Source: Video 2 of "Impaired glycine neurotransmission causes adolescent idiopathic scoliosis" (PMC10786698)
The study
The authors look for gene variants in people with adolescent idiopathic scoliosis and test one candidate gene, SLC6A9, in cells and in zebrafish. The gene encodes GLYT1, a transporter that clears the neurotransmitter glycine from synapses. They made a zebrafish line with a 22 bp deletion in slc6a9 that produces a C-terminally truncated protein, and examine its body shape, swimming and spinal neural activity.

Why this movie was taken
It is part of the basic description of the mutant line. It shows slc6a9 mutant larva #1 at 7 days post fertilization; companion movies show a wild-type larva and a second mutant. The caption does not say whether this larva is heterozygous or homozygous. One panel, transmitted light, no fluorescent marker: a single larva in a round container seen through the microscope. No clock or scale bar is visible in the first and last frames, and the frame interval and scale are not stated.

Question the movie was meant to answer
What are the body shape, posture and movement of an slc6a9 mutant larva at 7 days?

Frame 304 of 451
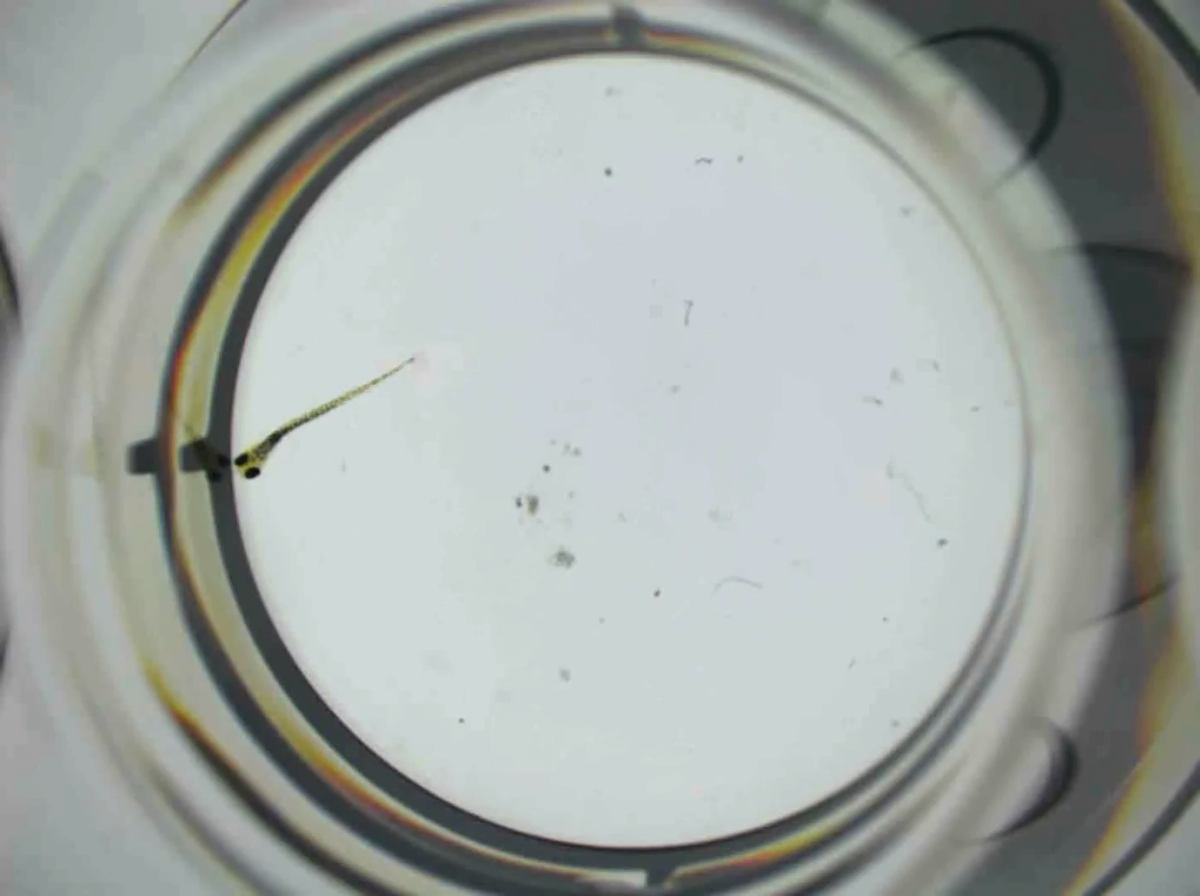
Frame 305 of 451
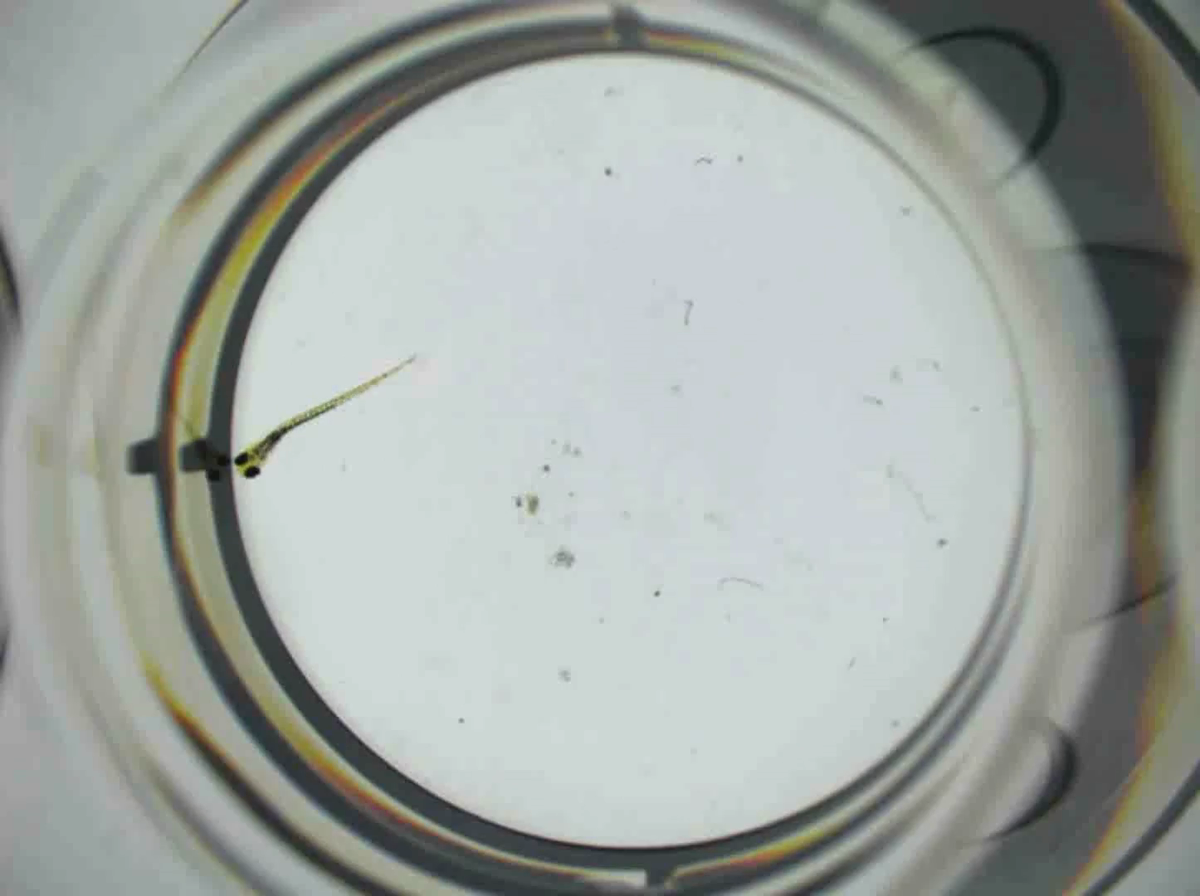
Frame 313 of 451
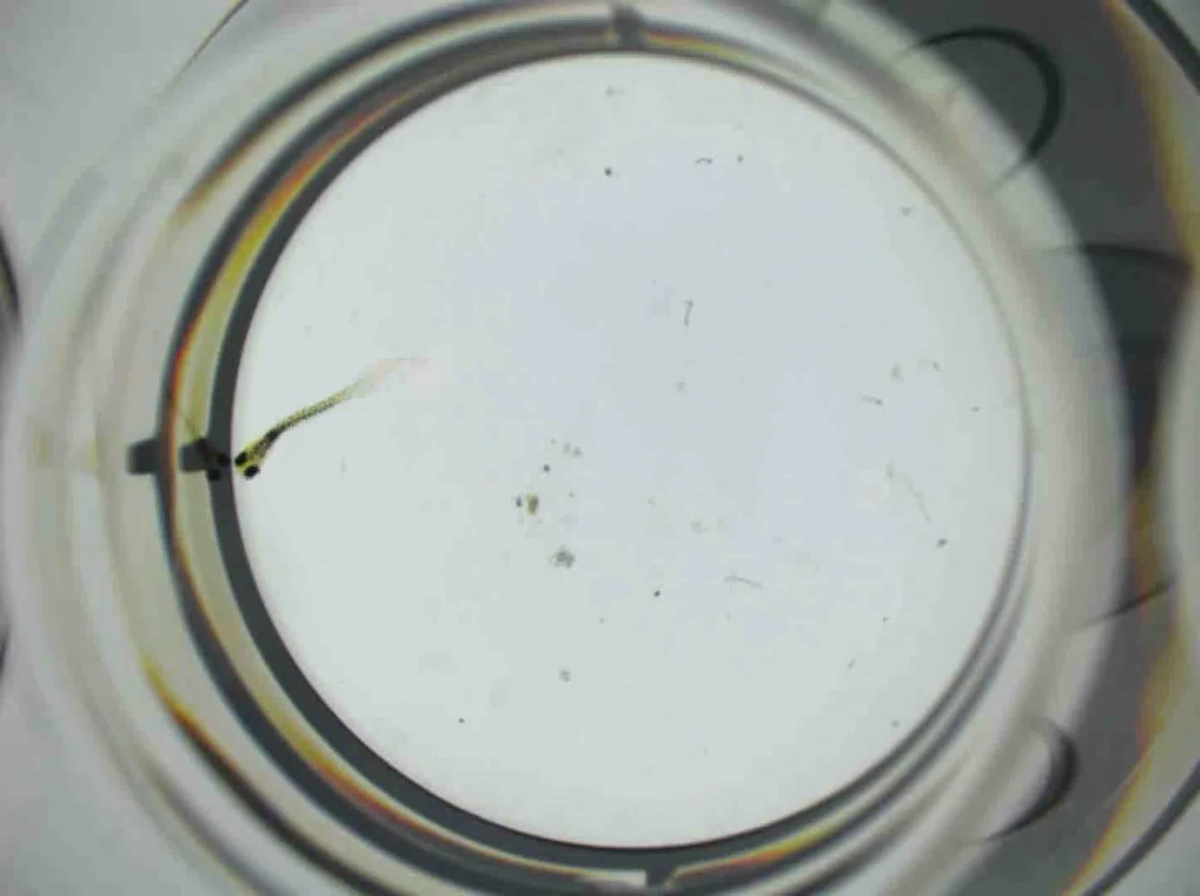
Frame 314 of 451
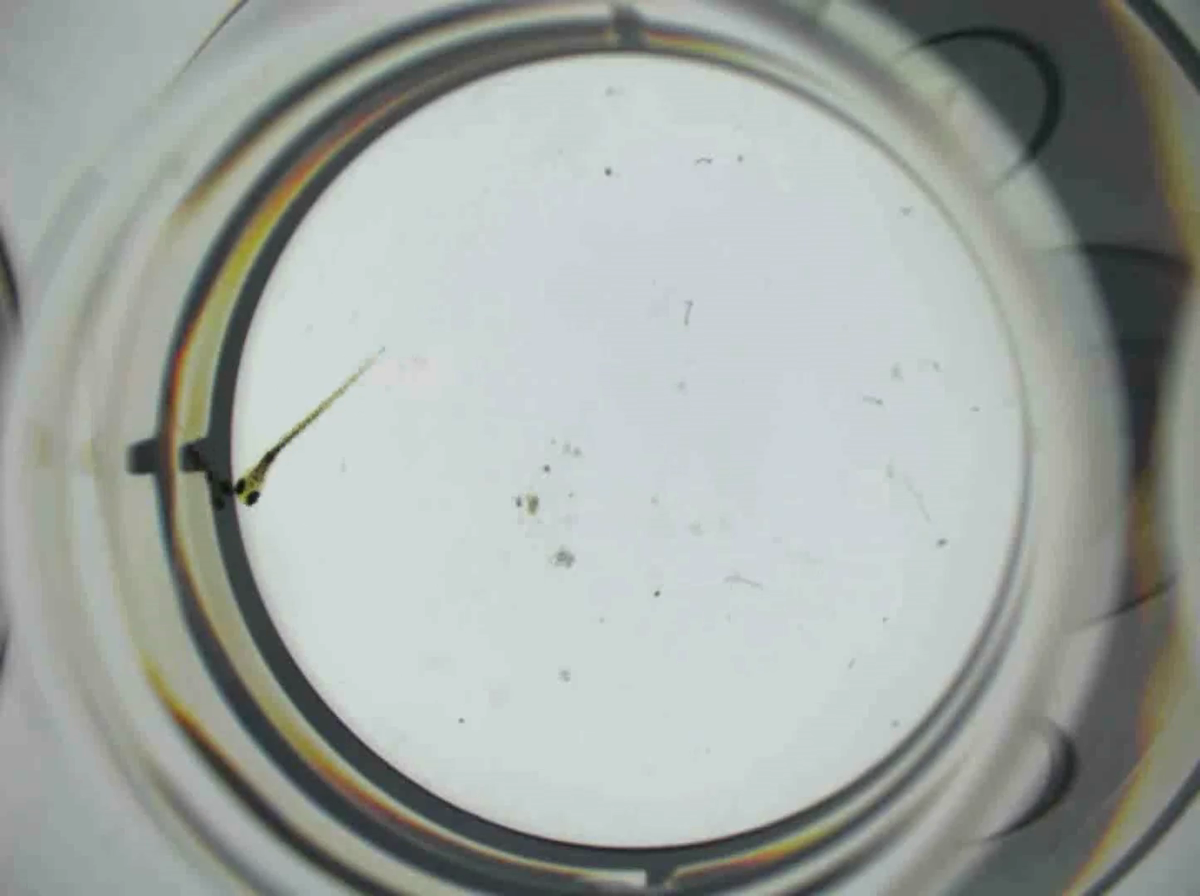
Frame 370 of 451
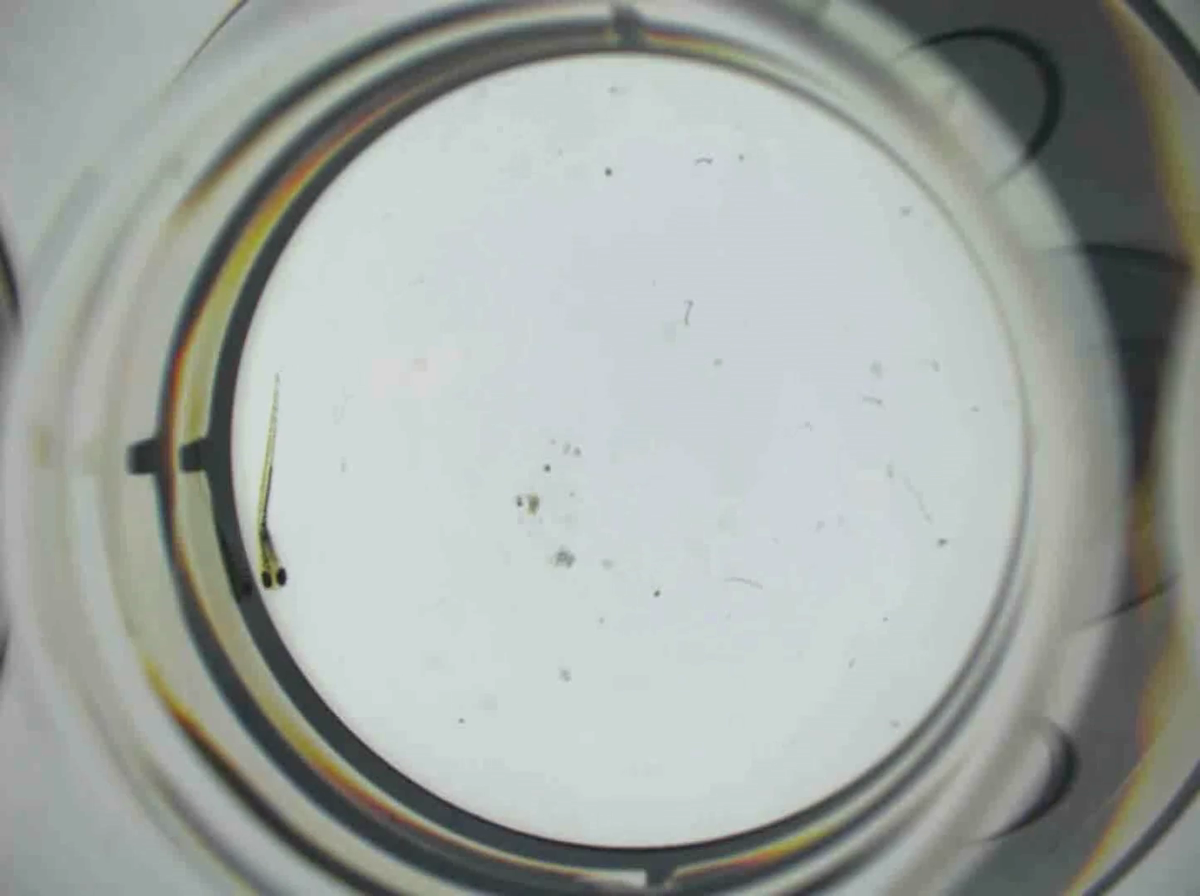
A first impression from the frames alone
The bend disappears quickly during strong beating but returns slowly over many frames. Seen in frames: the angle behind the head drops from about 24 to 17 degrees around the beats at 301-302, and to about 6 degrees during the strongest swimming at 324-327. It then returns to about 20 degrees, and to 23-25 degrees by 400-426, always on the same side. Straightening accompanies beats lasting one or two frames, whereas re-bending is gradual. Inference: swimming may overcome a weak tonic asymmetry or an elastic set, which reasserts itself when rhythmic drive stops. This could be a dynamic, activity-dependent curve that precedes any structural one, which matters for a scoliosis model. Body roll could produce part of the angle change.

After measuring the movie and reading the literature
Mutant fish's bend relaxes in strong swimming
In two slc6a9 mutant zebrafish larvae the sideways bend behind the head nearly disappears around some strong swimming bouts and then returns on the same side; body roll exaggerates the change without explaining all of it, most weaker movements leave the bend unchanged, and the cause was not tested.

The decisive tests, a second view, muscle block and resting wild types, cannot be run on these files, so the cause is untested.

A larva with impaired glycine clearance rests with a kink just behind the head. The first reader proposed that strong swimming removes the kink quickly and that it creeps back. The loss is real: the bend falls from 25 to 17 degrees at 301-302 and to about 5 degrees at 325-327, then returns on the same side. The slow return is not: its time constant is about 7 frames, and the final straightening also took about 7. Nor is it general. Of 24 movement episodes in this larva, 5 lowered the bend by at least 5 degrees and 2 by at least 10; all four of the strongest did, but only one of the other twenty.

Body roll is a serious confound. As the bend returns, a dark stripe slides from the middle of the trunk to its edge, and bend and stripe position correlate at 0.82-0.91 in the clearest episodes, 0.59 overall. Roll does not explain everything: with the stripe near the midline the bend was 15-26 degrees early in the movie and 5-9 degrees at 322-332.

A second mutant shows the same loss and return in both strong bouts examined, on the opposite side. There the bend is present before the stripe moves. It also lies straight and almost motionless for 11 frames, which argues against elastic recoil; but the bend returns during a fresh movement, so a turn cannot be excluded. In larva #1 bend does not lead roll. An eye-based angle disagrees with the midline in larva #2. Wild type showed no comparable bend in 22 frames but hardly rests.

The source paper already attributes the curve to unbalanced muscle activity and calls these larvae curved "most of time". Figures 4, 5, 6 and Supplemental Figure 12 give still-image angles or embryonic calcium activity, not bend against bouts or roll. The nearest known behaviour is a normal righting reflex that bends the body near the swim bladder; a lateralised version of it remains possible.

What stands: in two of two mutant larvae, whose genotypes are not stated, a one-sided bend nearly disappears around some strong bouts and returns. Still-image curvature in such larvae may depend on when and at what roll they are photographed. Two views, many genotyped fish, resting wild types and neuromuscular block would separate tone, reflex and set.

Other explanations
1. Pure projection of a constant three-dimensional curve under changing roll: about 17% as the whole explanation, very likely a contributor. For: r 0.82-0.91 in two episodes, overlapping recovery constants. Against: different bends at matched offset; bend before stripe shift in mutant #2. A two-view reconstruction would decide; not available.

2. Vestibular bend reflex (rolled larvae bend near the swim bladder toward the ear-up side; PMC10006170): about 20% as main cause. For: same site, tonic, coupled to roll. Against: mutant #2 bends before it rolls; the normal bend is slight and decays as the fish rights itself. The stripe could not be identified as dorsal or ventral, so roll direction is untested.

3. Passive elastic or skeletal set overcome by swimming: about 10%. For: fixed side in each larva, smooth return in #1. Against: motionless straight interval in #2.

4. Tracking or video artefact: under 3%; visible in raw crops and in a second movie.

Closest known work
PMC10006170 (opened, nearest): normal larvae answer a roll tilt with a tonic bend near the swim bladder by posterior hypaxial muscles. Same site and roll coupling; differs in being a transient corrective reflex in wild type. Left as new: a persistent fixed-side bend in two slc6a9 mutants that nearly vanishes around strong bouts.
PMC10786698 (source, opened): same larvae; proposes muscle imbalance and "curved most of time"; no time course, bout or roll measurement in the text and figures examined.
PMC7862283 (opened): 5-day glyt1 mutants have normal bouts, begun less often; no resting bend in passages read.
PMC4925712 (opened): review of slc6a9 (shocked) mutants with motor recovery by 4-5 dpf; no resting bend in passages read.
PMC4213728 (abstract only): manganese-treated larvae float on their sides, show a curved spine and swim in circles, reversibly; different cause.

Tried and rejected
Roll-only account (matched offset). Slow recovery to frame 426 (fit). A rule that every beat straightens the body (5 of 24 episodes). Bend leading roll as a general rule (holds in mutant #2, not in larva #1). Interocular bend: departs from the midline measure in larva #1 between about 110 and 315 and in mutant #2. First arena mask failed; first full scan of other movies gave no output and was replaced by sampled frames, with gaps at 292-297 and 415-418. Roll direction from the stripe abandoned.

